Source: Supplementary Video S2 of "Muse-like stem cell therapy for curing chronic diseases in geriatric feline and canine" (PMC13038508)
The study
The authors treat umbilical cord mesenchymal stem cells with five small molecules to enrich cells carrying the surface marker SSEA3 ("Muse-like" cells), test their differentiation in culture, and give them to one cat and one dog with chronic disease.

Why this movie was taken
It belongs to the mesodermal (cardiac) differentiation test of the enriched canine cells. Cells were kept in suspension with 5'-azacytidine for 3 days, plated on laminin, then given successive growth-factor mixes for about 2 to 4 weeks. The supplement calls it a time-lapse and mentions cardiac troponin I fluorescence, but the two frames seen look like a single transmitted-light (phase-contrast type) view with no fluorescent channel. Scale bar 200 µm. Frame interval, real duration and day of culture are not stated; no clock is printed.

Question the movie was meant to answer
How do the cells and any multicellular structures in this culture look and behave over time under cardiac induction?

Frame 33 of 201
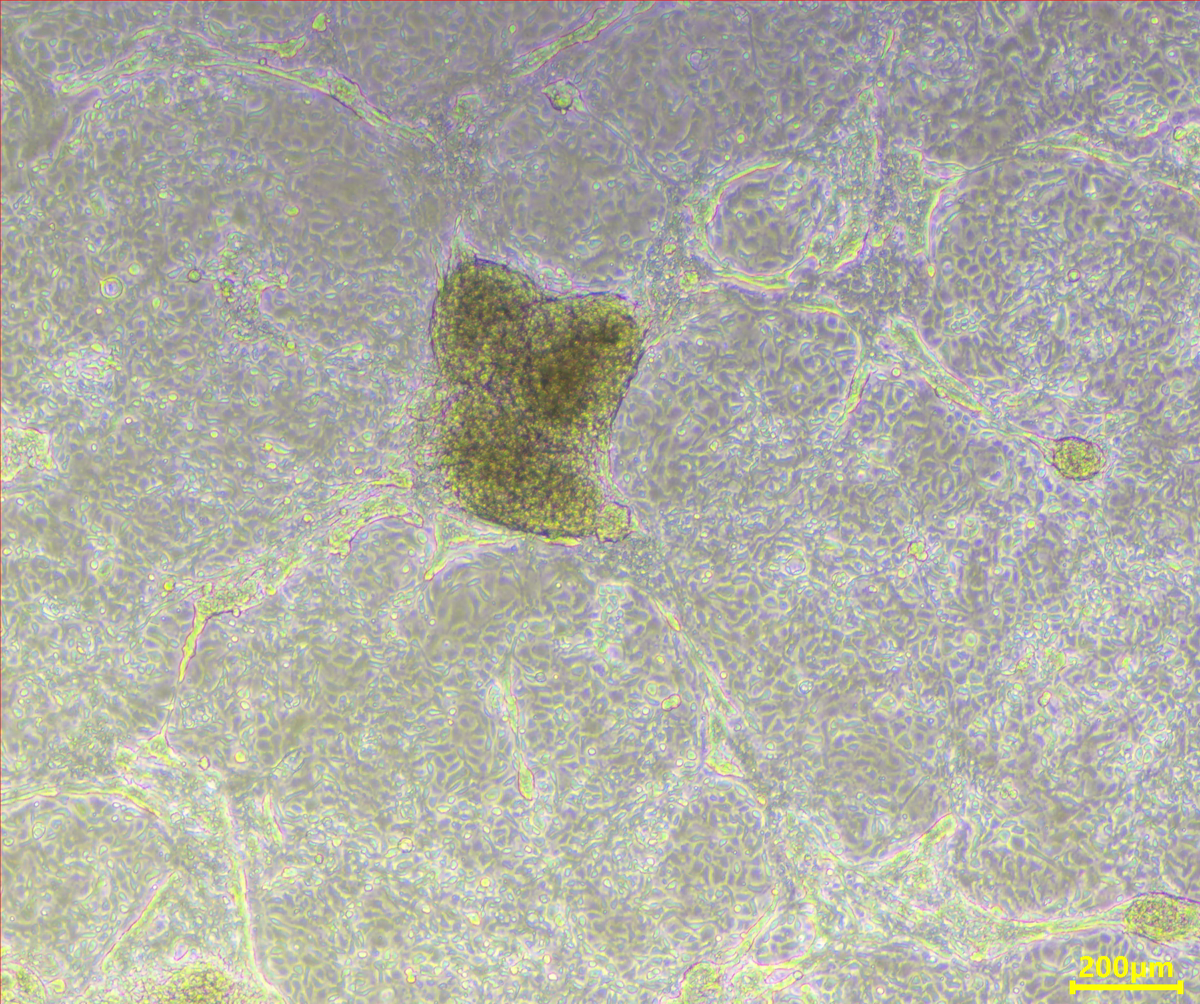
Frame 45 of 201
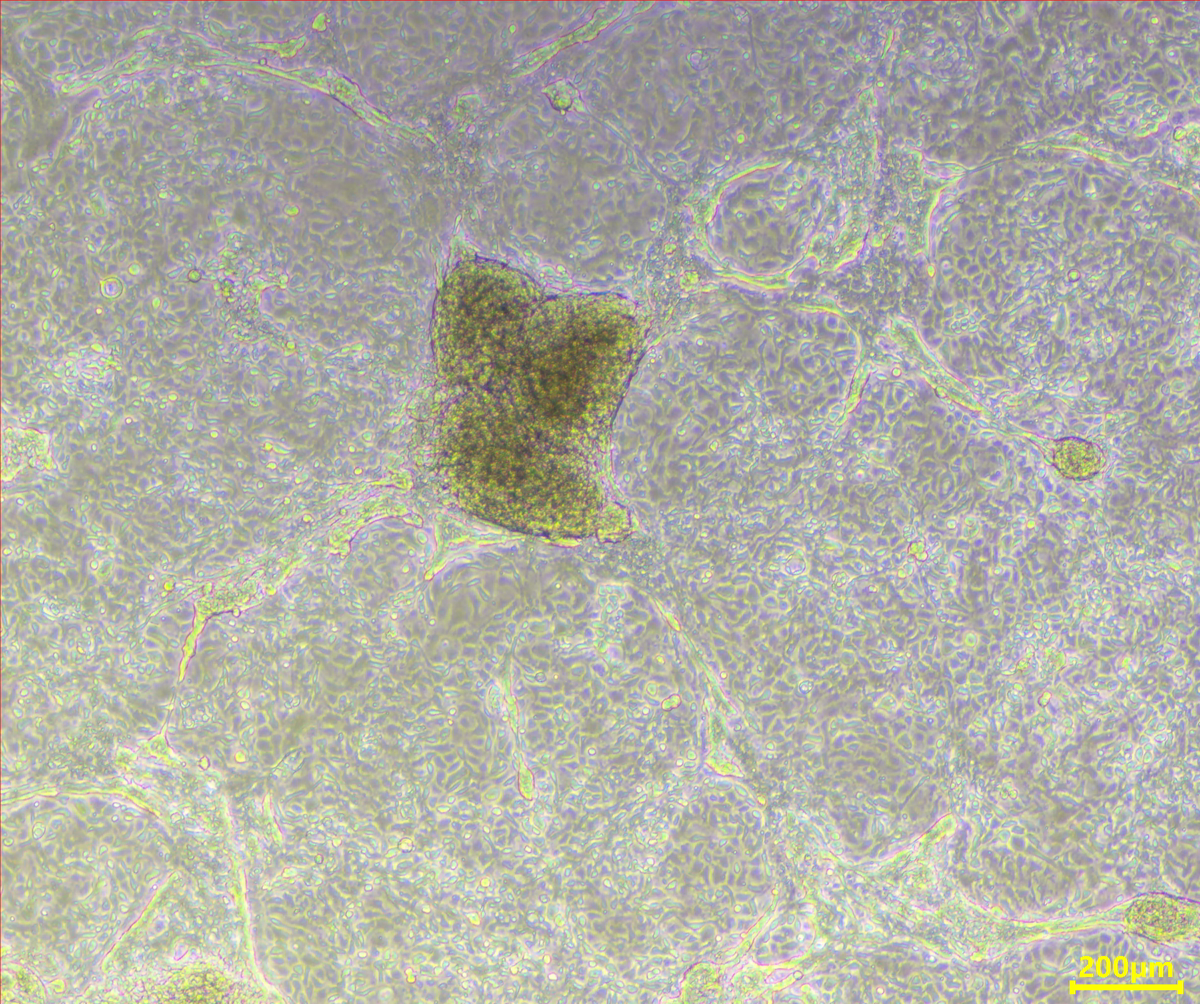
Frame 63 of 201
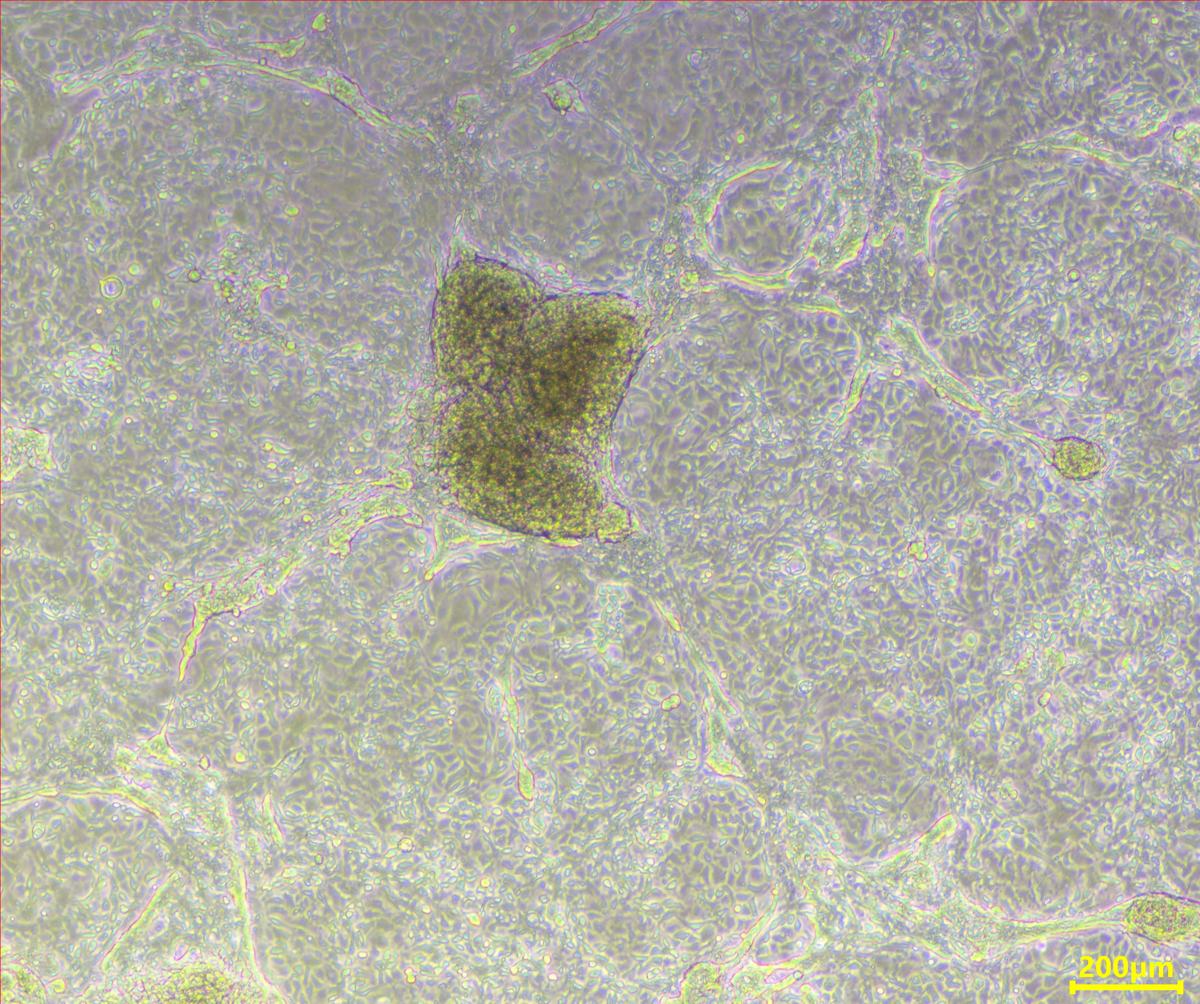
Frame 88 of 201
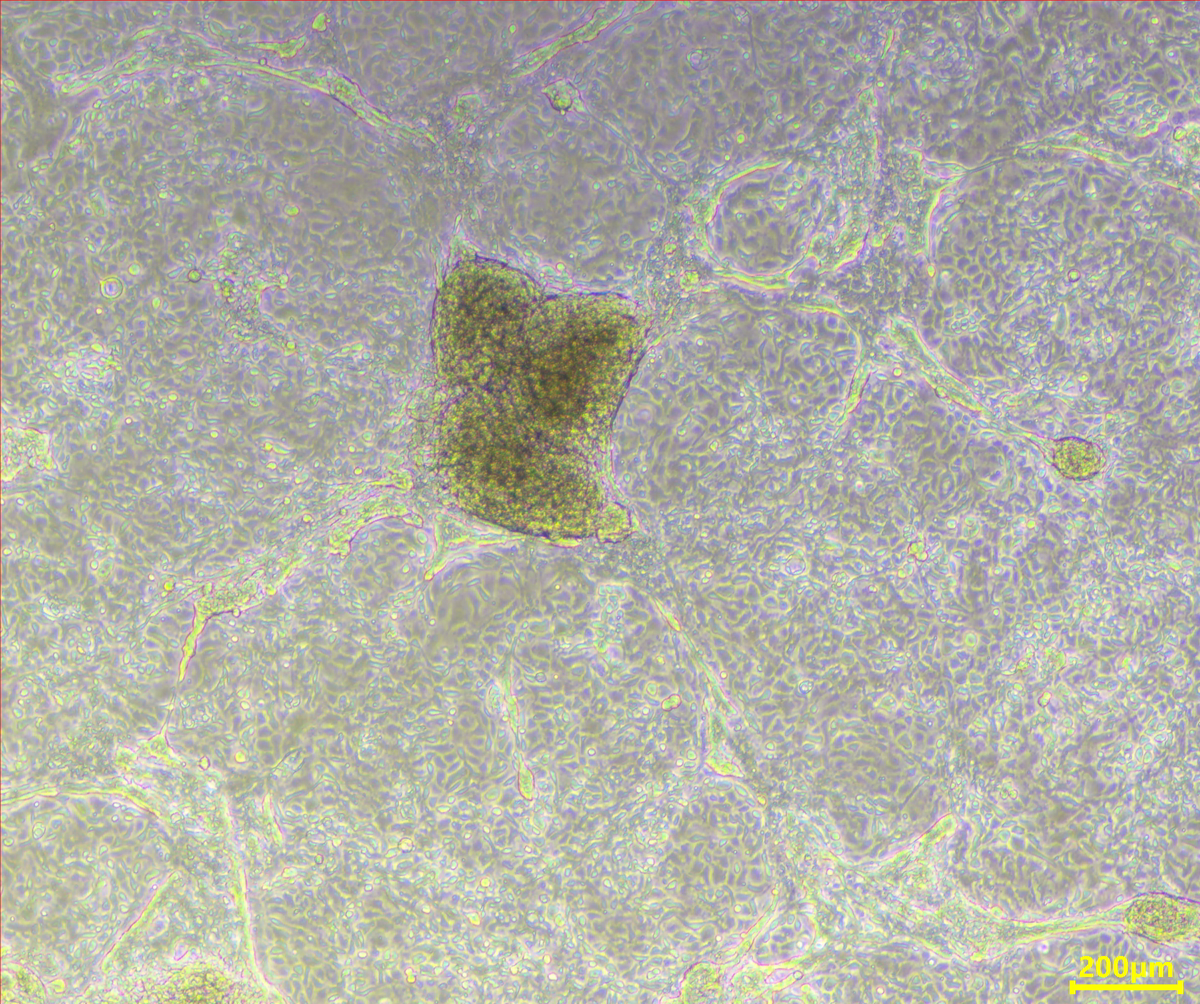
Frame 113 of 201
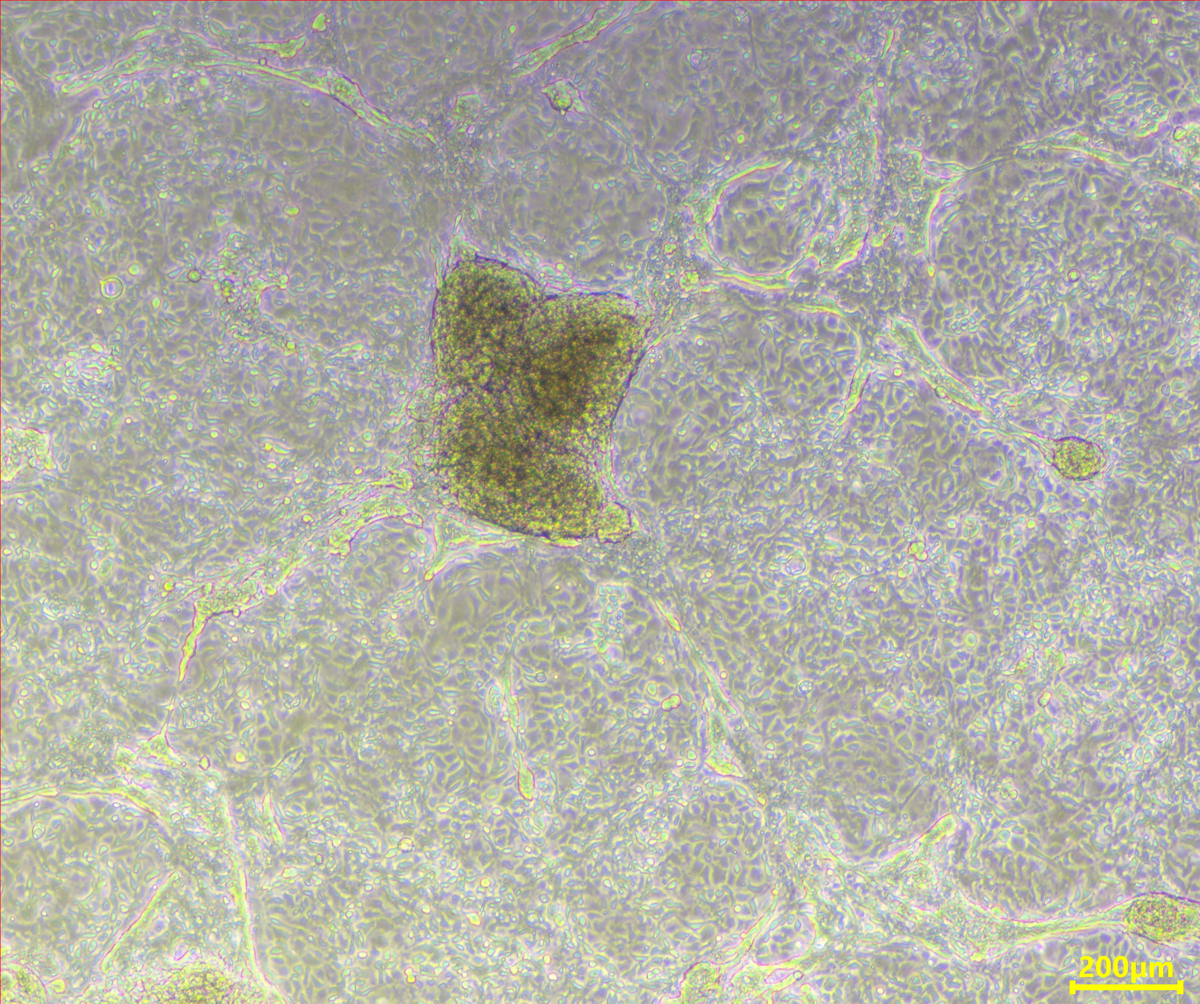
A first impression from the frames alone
A distant aggregate leads the large mass in both beats, with a delay about as long as a whole relaxation. Seen: the cut-off aggregate starts at frames 27 and 128; the large mass follows at about 32 and 131-132. The delay (about 4-5 frames) is similar to the roughly 5 frames of relaxation, and this ratio needs no frame interval. The mass itself shortens nearly in unison, so almost all the delay lies outside it. Known: well-coupled cardiac tissue normally conducts much faster than this would imply if a twitch lasts a fraction of a second. Inference: the cords could act as a slow, nodal-like delay line, through poor gap-junction coupling, a bottleneck where cord meets mass, a slow calcium wave, or mechanical triggering. Two beats do not exclude chance.

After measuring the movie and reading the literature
Far-apart beating clumps twitch in sequence
Two clumps of contracting cells about 1 mm apart twitch one after the other in the same order in both recorded beats, with a gap of about 5 and then about 4 frames; two beats suggest but do not prove that they are linked, and nothing shows that the strand between them carries or delays a signal.

What cannot be tested comes first. Coupling, its direction, its route and its speed would need many beats, a known time base, a calcium or voltage signal and a cut cord. This movie offers two beats of transmitted light.

What is seen is solid. An aggregate cut off by the lower-left edge contracts before the large mass about 0.97 mm away in 2 of 2 beats: 27.1 against 32.5, and 128.5 against 132.2. Signed displacement, which a brightness step does not affect, gives the same order. An apparent encoder keyframe at frame 128 to 129 therefore does not create it. The mass activates within less than one frame, so almost all the delay lies outside it. The delay is not constant, however: 5.4 frames, then 3.7.

Several measurements cut against a simple story. A third site at the lower right beats at 28.0, 101.6 and 166.2. It fires close to the cut-off aggregate once, is silent at the next beat, and its later beats evoke nothing in either neighbour. Coincidence without coupling thus happens in this field. In the companion movie the large mass and an aggregate about 1.25 mm away also keep their order in 2 of 2 beats, but there the large mass leads. In all, 2 of 4 comparable pairs keep order; 2 do not. For independent rhythms, matches this close have a chance of 2-8% in the main movie and 1-5% in the companion, before correcting for choosing pairs and tolerances afterwards. I put coupling or a common driver at about 60% and chance at about 30%.

The cord as a nodal-like delay line is an inference without a measurement behind it. Strands near the leading aggregate move toward it in step with its beat; the part near the mass moves toward the mass only when the mass contracts. That is passive tugging and does not time a signal. No visible tug reaches the follower before it starts in either movie, so a visible mechanical trigger is unlikely. The attachment corner is not where the mass starts, and which region is first depends on the method. The leader is cut by the frame, so a driver outside the field is fully open.

The source paper shows this mass as a still in Fig. 2D and mentions beating clusters in its supplement, without timing. Slowed, loss-prone beating through fibroblasts is known (PMC3123623), as is a roughly 320 µm limit for passive bridges (PMC4502285). What remains new is only the culture type and the distance, in two pairs with two beats each.

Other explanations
1. Independent pacemakers in chance sequence: about 30%. For: two beats, unequal lags and intervals, BR is an uncoupled site that once coincides with LL. Against: movie 1's second locked pair; near-equal periods in both pairs.
2. A third site outside the field driving both: part of the 60%, roughly a quarter of it. For: LL is truncated. Against: nothing direct. BR is excluded as that driver (its two later beats evoke nothing).
3. Mechanical triggering by a visible tug along the cord: about 5%. Against: during LL's twitch the cord middle moves at most about 0.02-0.04 px (near noise) and the cord end and mass corner at most about 0.02 px before the mass starts, while the same measure finds 0.3-0.7 px strand pulls nearer LL. In movie 1 the path nearer the mass is pulled 0.1-0.2 px but the far aggregate shows at most about 0.02 px before it starts. Substrate tension too small to see is not excluded.
4. Slow, nodal-like delay line in the cord itself: about 15% (a subset of the 60%). For: the delay lies outside the mass. Against: no signal seen in the cord; the mass corner where it attaches is among the later regions, and a lower interior band is earliest, by image change in both beats (a check map); by displacement the top patch is earliest, so entry site is method-dependent and unresolved; the lag is not constant.
5. Encoding artefact producing the order: about 1%. The keyframe cannot explain beat 1, and displacement, insensitive to it, gives the same order.

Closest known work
Nearest opened: PMC3123623: cardiomyocytes or small cardiomyocyte networks joined by fibroblasts synchronise with added delay (0.7-11 ms over 120-180 µm; 0.016-0.23 m/s) and sometimes lose synchrony. Same: sequential, slowed, loss-prone beating across non-muscle cells. Differs: micro-scale chip, electrical recording, known time base.
PMC4502285 (review, opened): a myofibroblast insert delays the impulse by about 30 ms and passes it only up to about 320 µm. Same: a cellular bridge as delay. Differs: about 0.97 mm here, so a purely passive bridge would not be expected to work.
PMC7810870 (opened): beating clusters from mouse adipose stromal cells with synchronised contraction; no lag between distant clusters in the passages read.
Abstract only: PMC8178324, PMC8313529, PMC10891142.
LEFT AS NEW: only the setting (a mesenchymal-stem-cell-derived culture) and the roughly 1 mm separation, in 2 pairs with 2 beats each.

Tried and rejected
Keyframe or duplicate-frame origin of the order: rejected. BR as common driver: rejected. Visible mechanical pull reaching the follower: not found in either movie, with strand pulls as positive control. Timing a wave along the cord: not possible, since strands near LL move toward LL with it and the part near the mass moves toward the mass with the mass. Earliest activation at the cord's attachment corner: not found. Constant delay: rejected. 'Distant leads large' as a rule: rejected by movie 1. Absolute speed: unknown; assuming real-time 25 frames/s, which nothing supports, it would be about 5-7 mm/s. Scripts that failed and were redone: a check (version error), a check (partial), a check (no output); a check's whole-field search printed only in part.

